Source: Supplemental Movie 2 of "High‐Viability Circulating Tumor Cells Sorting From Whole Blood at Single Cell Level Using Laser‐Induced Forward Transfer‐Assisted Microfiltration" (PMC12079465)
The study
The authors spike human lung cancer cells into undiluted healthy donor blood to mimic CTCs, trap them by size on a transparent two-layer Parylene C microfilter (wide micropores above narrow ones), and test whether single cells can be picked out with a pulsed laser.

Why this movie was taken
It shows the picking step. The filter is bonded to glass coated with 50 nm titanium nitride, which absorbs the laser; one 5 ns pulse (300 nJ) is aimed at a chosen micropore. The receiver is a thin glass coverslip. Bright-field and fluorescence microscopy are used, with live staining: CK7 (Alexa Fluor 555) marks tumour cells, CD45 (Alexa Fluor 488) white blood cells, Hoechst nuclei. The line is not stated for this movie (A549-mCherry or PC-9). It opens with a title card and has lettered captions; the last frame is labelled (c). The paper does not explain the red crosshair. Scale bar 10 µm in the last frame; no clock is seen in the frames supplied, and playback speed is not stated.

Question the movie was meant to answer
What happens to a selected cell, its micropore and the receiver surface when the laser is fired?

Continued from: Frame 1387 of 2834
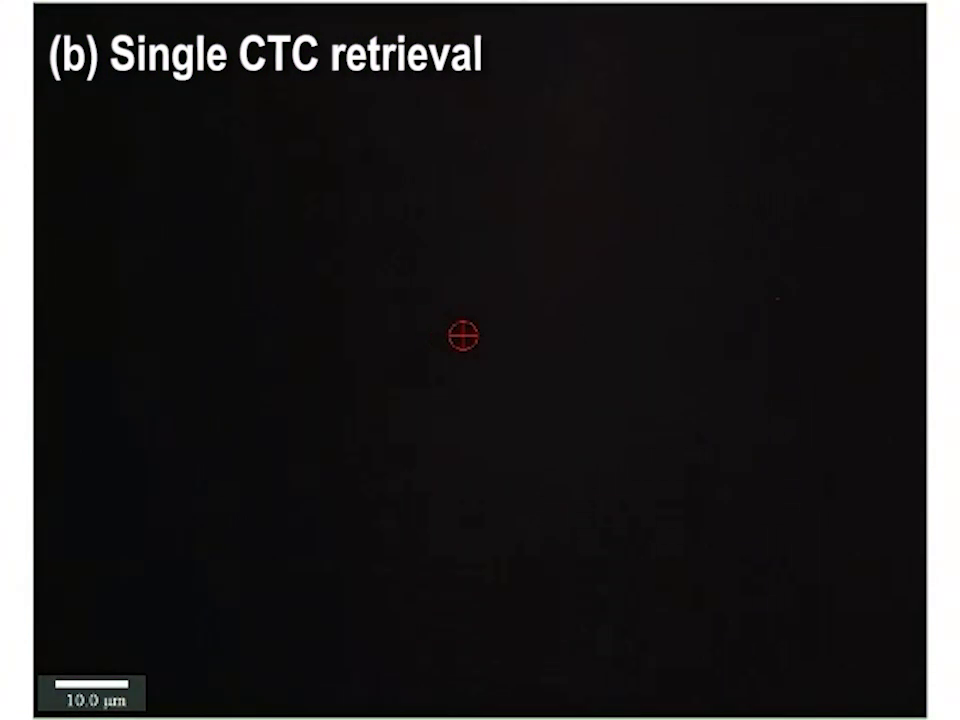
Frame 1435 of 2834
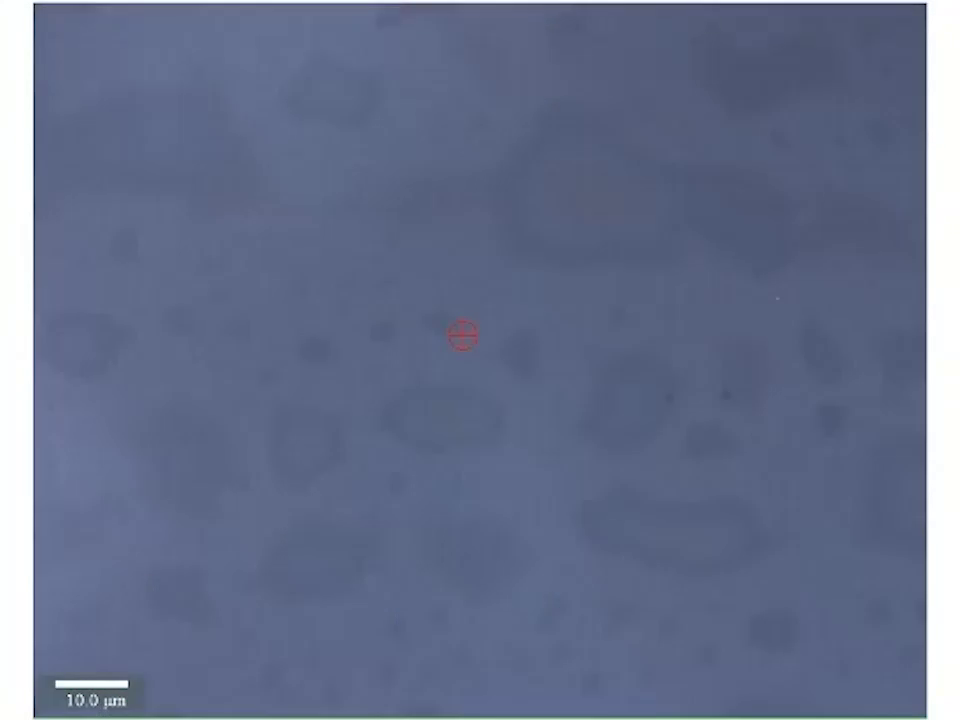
The pulse emptied one well without disturbing its neighbours, and bright-field now agrees with the loss of nucleus and keratin. The targeted well is a clean hexagon with no textured body, and its wall is nearly as bright as those of the empty wells. Several others keep hazy rims or crescent edges, as expected if cells still sit in them. The lattice shows no tear or distortion, so the polymer probably confined the push.

The dark mark in the targeted opening is smaller than just after the pulse but persists, off-centre and at the crosshair. That strengthens the idea that the crosshair marks the aim point and that titanium nitride was removed or altered there.

The view then returns to the same area of receiver, where the patches have shrunk. Many of the smallest have vanished, and several larger ones have lost about a fifth to two-fifths of their area in place, some becoming pale-centred. This makes liquid droplets, now drying, more likely than a static residue, and any cell that landed would share that drying air. The oval patch near the crosshair, about 16 by 8 µm, is one of these shrunken patches and was there before the pulse, so it is not the transferred cell. Landing therefore remains unproven.

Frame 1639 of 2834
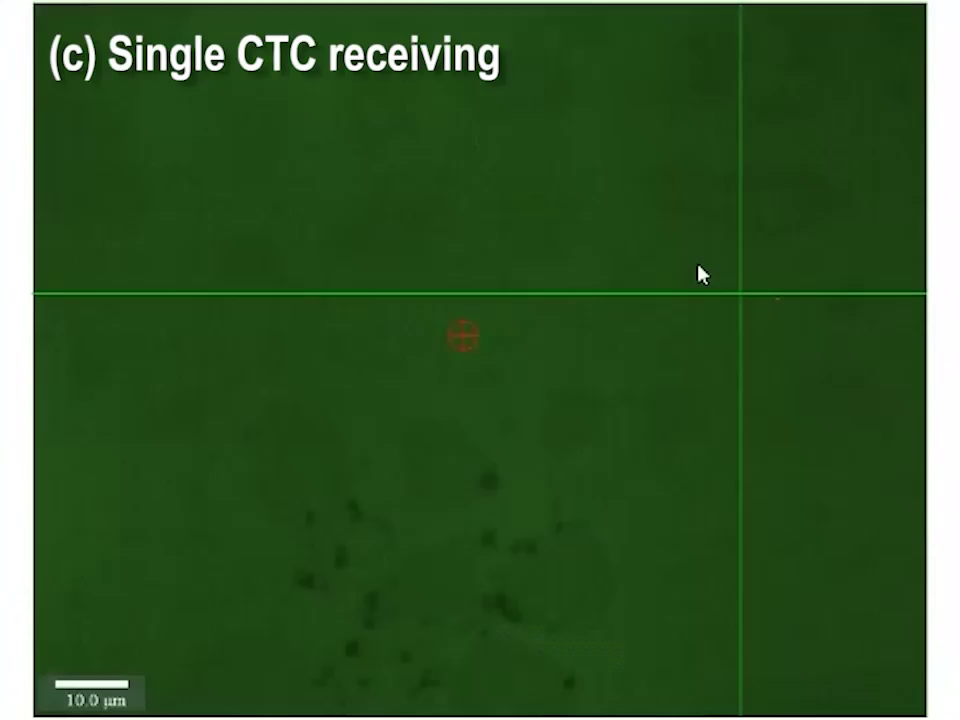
The receiver carries a scatter of dark specks, but whether this pulse threw them there is not shown. As the stage moves, some 40 of them, about 1-3 µm each and spread over roughly 65 by 55 µm, enter from outside the area viewed before the shot. The nearest lie about 65 µm from the aim point and their centre about 100 µm away, which is far for debris driven straight across. They could be titanium nitride fragments from this pulse, but also material left by an earlier shot, cell debris or platelets. My earlier argument against a splash applies only to the field seen both before and after firing.

The specks are too small to be whole tumour cells. Faint rounded patches 14-18 µm wide lie among them: one could be a flattened cell, but they could equally be more of the liquid droplets. The specks keep their arrangement while the stage moves, so they are stuck to the surface.

The view finally turns to a dimmer, tinted light in which the specks are still seen dark against the background. Bright background light is therefore probably still present, so the lack of a glowing cell here says little, and intact landing remains unproven.

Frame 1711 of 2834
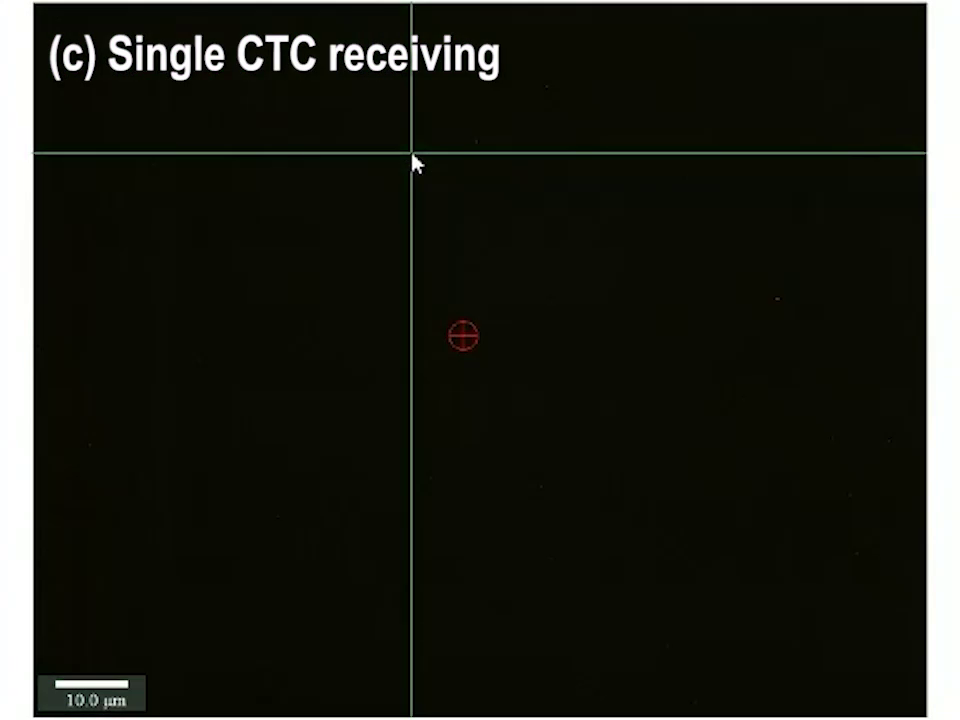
The transferred tumour cell still cannot be found by fluorescence. The specks first stay fixed among the faint patches, consistent with debris stuck to the receiver rather than cells drifting or spreading. The background light then drops in stages until specks and patches vanish together, which fits a change of illumination or channel, not detachment or dissolving.

The darker views test labelling better than the lit ones, and no cell-sized signal appears; the one persistent bright point is probably a camera defect, since it holds its position across channels.

If the first dark view is CD45, its blankness fits a CK7-positive, CD45-negative cell, but equally no cell at all. If the last, differently tinted view is CK7, a retained keratin signal should appear once exposure is adequate. Its absence could reflect low exposure, wrong focus, a cell outside this field, or lost label.

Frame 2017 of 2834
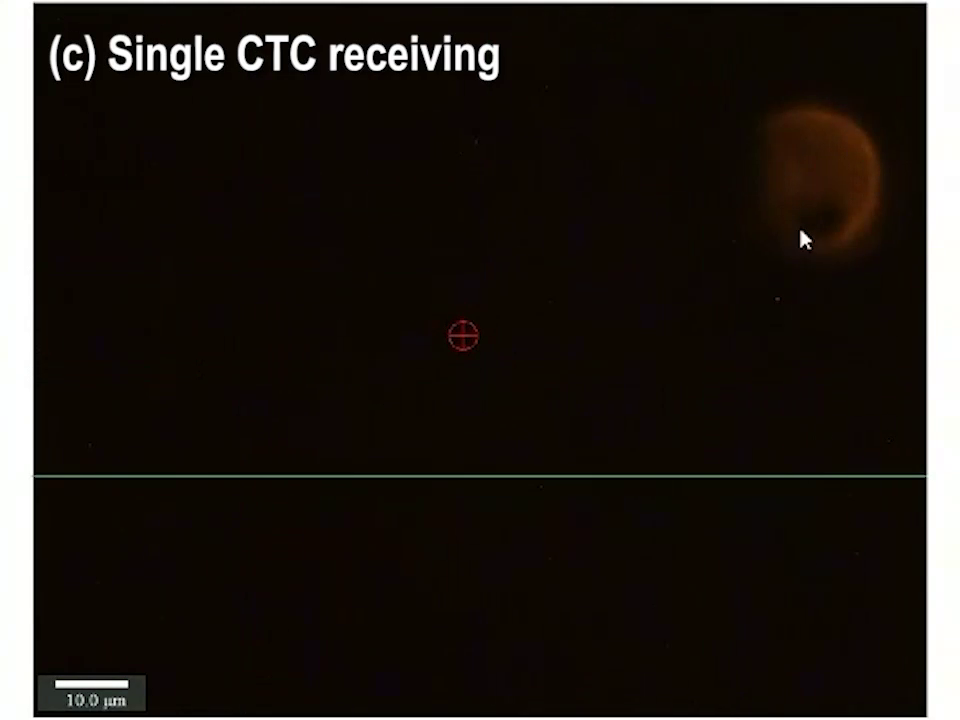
The transferred tumour cell has probably been found by moving the stage until its label came into view. A CK7-type glow first grazes one corner of the dark field, then shows as a partial, bright-edged body at the field's edge, and leaves again. It later returns whole under the receiving caption: a compact signal about 17 by 20 µm, some 55 µm from the crosshair. Each change is a jump while the field stays equally dark, so the operator was searching and the cell did not land or crawl in at that moment. The earlier blank views were therefore of places without the cell, not evidence that it had lost its label.

Burst cytoplasm should scatter or smear, so keratin confined to one rounded body suggests the cell arrived largely in one piece, although viability remains untested. Its larger outline than in the well (about 14 µm) could reflect flattening on the glass, swelling or defocus.

The signal is brighter along one side, echoing the crescent seen before ejection. The dark notch, about 4-5 µm wide, seems small for the nucleus and could be a vacuole, shadowing debris or local damage. Hoechst and bright-field of this spot would exclude the bystander still on the filter.

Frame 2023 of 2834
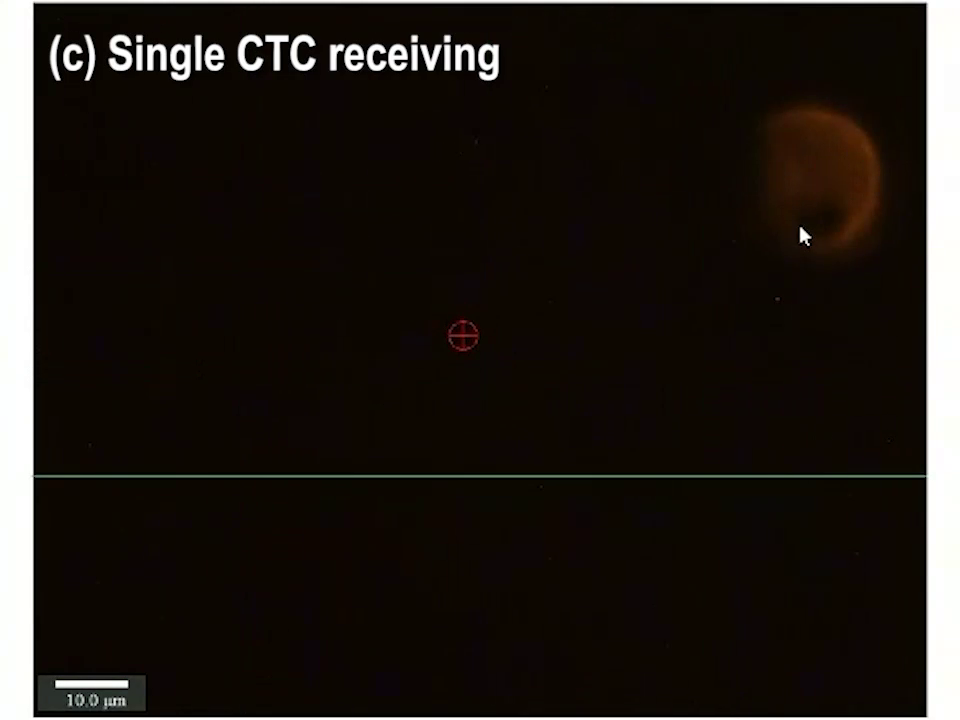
The presumed transferred tumour cell does not visibly change: its CK7-type signal keeps the same outline, bright edge and dark notch, with no drift, spreading or dimming. The notch is therefore a stable feature of the cell or of something lying over it, not momentary noise. A stationary cell fits one resting on the receiver, but only six frames have passed, too few to show firm attachment, slow leakage through a damaged membrane, or survival. Keratin filaments could also hold this pattern in a dead cell, since they form a tough, poorly soluble network. Whether the nucleus travelled with the keratin still depends on a Hoechst view of this same spot.

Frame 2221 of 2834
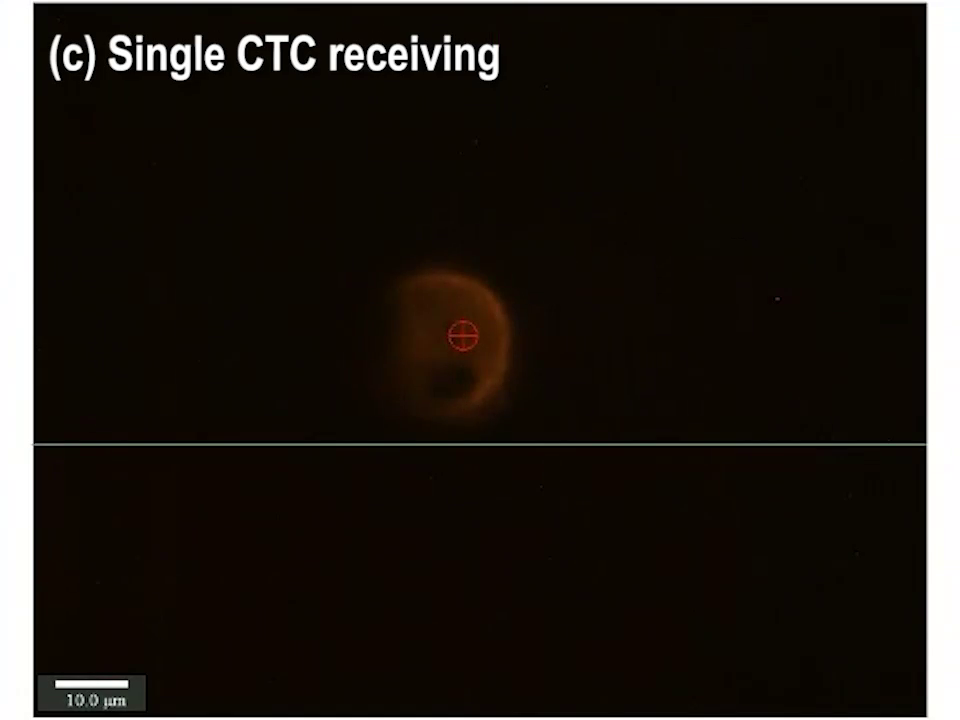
The received cell rides passively as the stage brings it to the crosshair, about 55 µm in two steps with a pause between; it is not migrating, since a crawling cell would normally change shape and could hardly stop and restart so abruptly. Its CK7-type signal keeps its outline, roughly 16 by 21 µm, with no visible lag, stretching or shedding. That fits a cell held on the receiver, though one sitting in a small droplet would also travel with the glass.

The bright side and dark gap move with the cell, so they belong to it or its immediate surroundings rather than to uneven illumination. With the pointer gone, the gap looks about 5–6 µm wide and is partly bordered by a keratin rim. It may be a vacuole, a keratin-poor region or part of an off-centre nucleus, so my earlier size argument against the nucleus was too confident.

The signal then holds steady, with no obvious bleaching or leakage. Only Hoechst can show whether a nucleus is present, and viability remains untested.

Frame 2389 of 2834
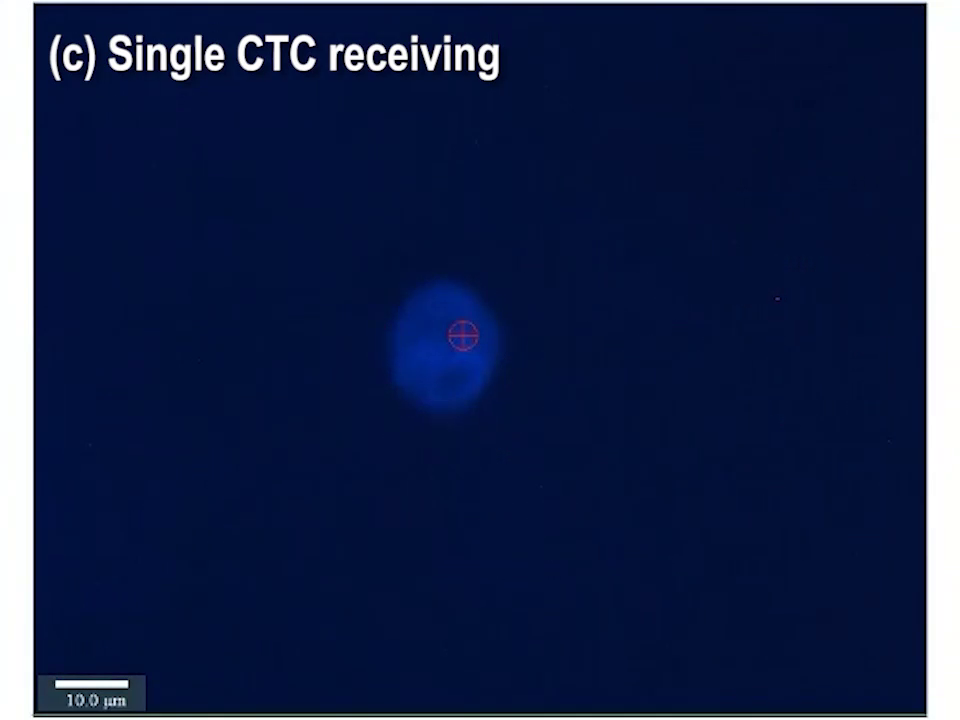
The transferred tumour cell has kept its nucleus: a single Hoechst signal, about 15 by 18 µm, occupies the same place as the CK7-type signal. DNA and keratin remaining together in one compact body make intact transfer much more likely than rupture. No other nucleus and no well pattern appear in this field, which supports a lone cell on the receiver rather than the bystander on the filter. The keratin faded only as the channel was being changed, so that loss does not indicate leakage.

The nucleus sits slightly away from the keratin-rich side, which helps explain the crescent. It nearly fills the cell outline, perhaps through flattening, swelling or blur. The gap in keratin, about 5 µm wide, lies wholly inside the nuclear signal, where Hoechst is nearly as bright as over the rest of the nucleus while keratin falls to about a third. Debris covering the cell should dim both, so it is now unlikely. The gap could be part of the nucleus excluding keratin, or a keratin-poor space or vacuole above or below it, since this view blends different depths.

The nucleus then holds its shape, with no visible fragmentation or DNA spreading. Hoechst also stains dead cells, so viability remains untested.

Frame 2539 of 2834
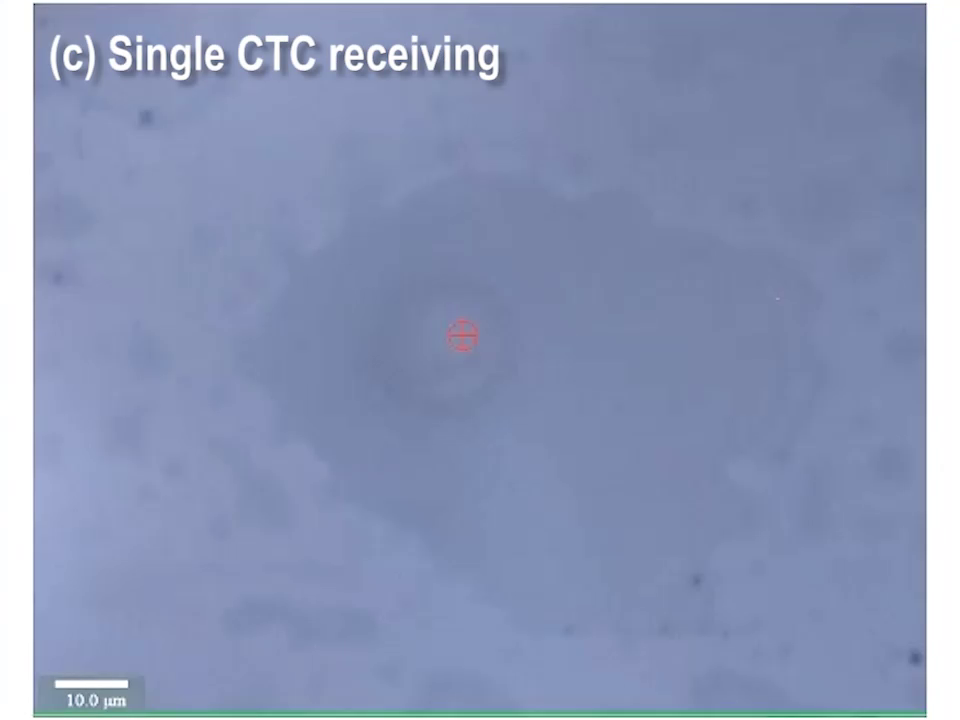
The received tumour cell sits inside a broad, thin patch, probably liquid that arrived with it or formed as condensed droplets merged. Bright-field shows a rounded body about 18-20 µm wide where keratin and Hoechst overlapped, lying off-centre in a lobed patch roughly 80 by 60 µm, far larger than the surrounding patches. Liquid could have cushioned the landing and slowed drying, but dried residue would look similar.

The cell shows no large bleb or shed fragment, although its soft outline hides membrane detail. No opaque particle lies over the keratin gap, which agrees with the Hoechst signal passing through it and leaves covering debris unlikely. Bright-field at this focus cannot tell a nuclear bulge from a vacuole.

A nearly dark view between Hoechst and bright-field, if CD45, shows no signal from this cell, as expected of a tumour cell, but there is no positive control. Cell and patch then fade and return unchanged, consistent with a focus or lighting adjustment. Viability remains untested.

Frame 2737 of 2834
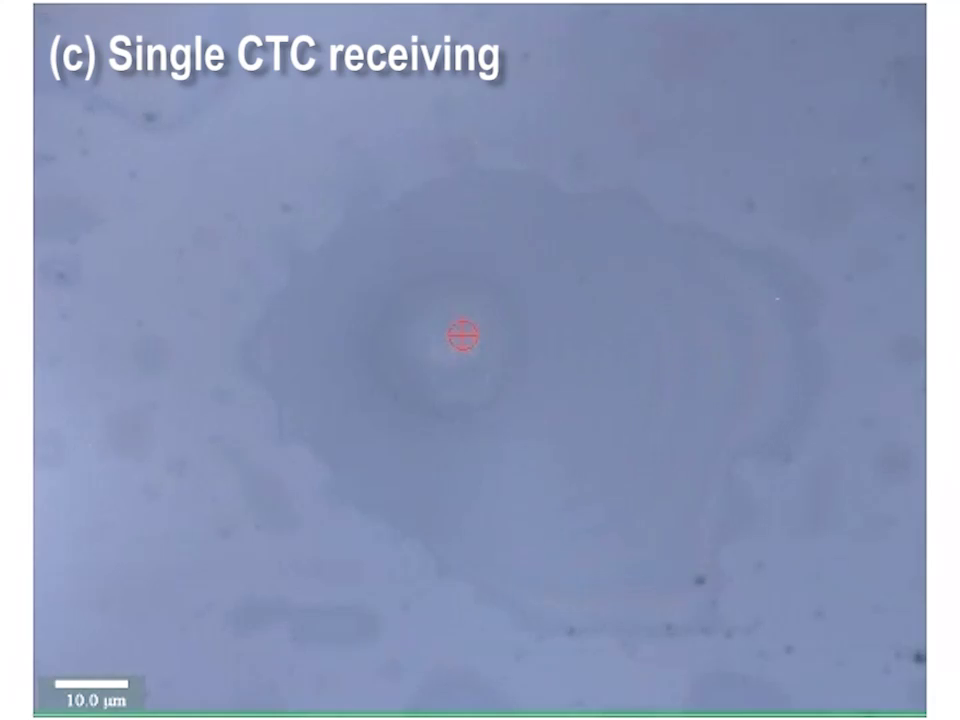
The liquid around the transferred tumour cell is probably thinning, while the cell itself stays whole and in place on the receiver, with no visible bursting or blebbing. Nested, curved lines become clear inside the patch margin on the side away from the cell and step inward by about 3-4 µm, while the outer boundary stays put. Lines of equal thickness in a wedge of liquid would move that way if the film thinned behind a pinned edge. Small specks across the glass sharpen at first and then stay sharp as the lines keep moving, so focus alone is a poor explanation.

The dark surround of the rounded body widens slightly, from about 16 to 18 µm. Because the focus was also shifting toward the surface, this cannot be read as spreading or swelling. The cell stays soft while the specks are sharp, so it probably stands above that plane, as expected of one that is still rounded.

A thinning margin would make dehydration and rising salt a real risk to the cell; other workers sealed the transfer of HeLa cells in a humid chamber to prevent drying (PMC5237295). The movie thus supports single-cell transfer with nucleus and keratin together, while membrane integrity and viability remain untested.

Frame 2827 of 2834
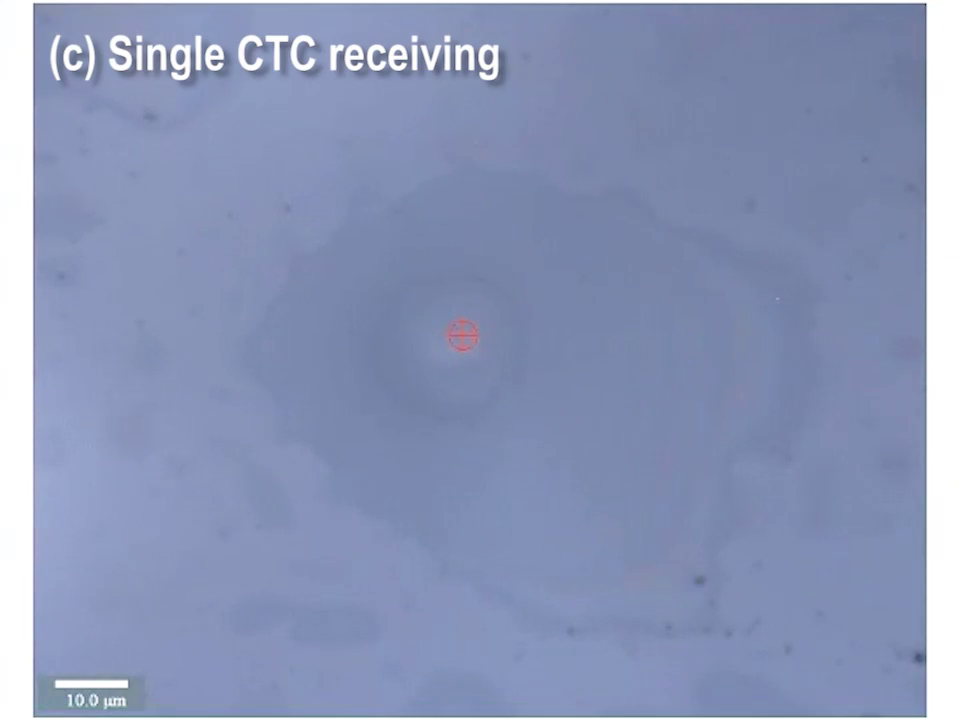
The transferred tumour cell does not visibly change as the movie closes, but the liquid around it probably goes on thinning. The rounded body and its darker surround stay about 19-20 µm across, with no bleb, spreading or drift. Over so few frames this argues only against rapid bursting or collapse; attachment and spreading usually take many minutes to hours, so their absence says nothing about health.

The surrounding patch keeps its outer edge while the nested lines inside it move about another micrometre toward the cell. Specks on the glass stay equally sharp, so a focus change is an unlikely cause, and a thinning film behind a pinned edge is the better reading. Video compression makes some lines flicker, and the rate cannot be given without a clock. Small specks stay lined up along part of the edge; in drying droplets, particles often collect at a pinned rim, but here they could simply be landed debris.

The movie thus ends with one emptied well, an intact-looking bystander, and one received cell with keratin and nucleus together in what is probably a drying film. The landing itself was not seen, and viability remains untested.

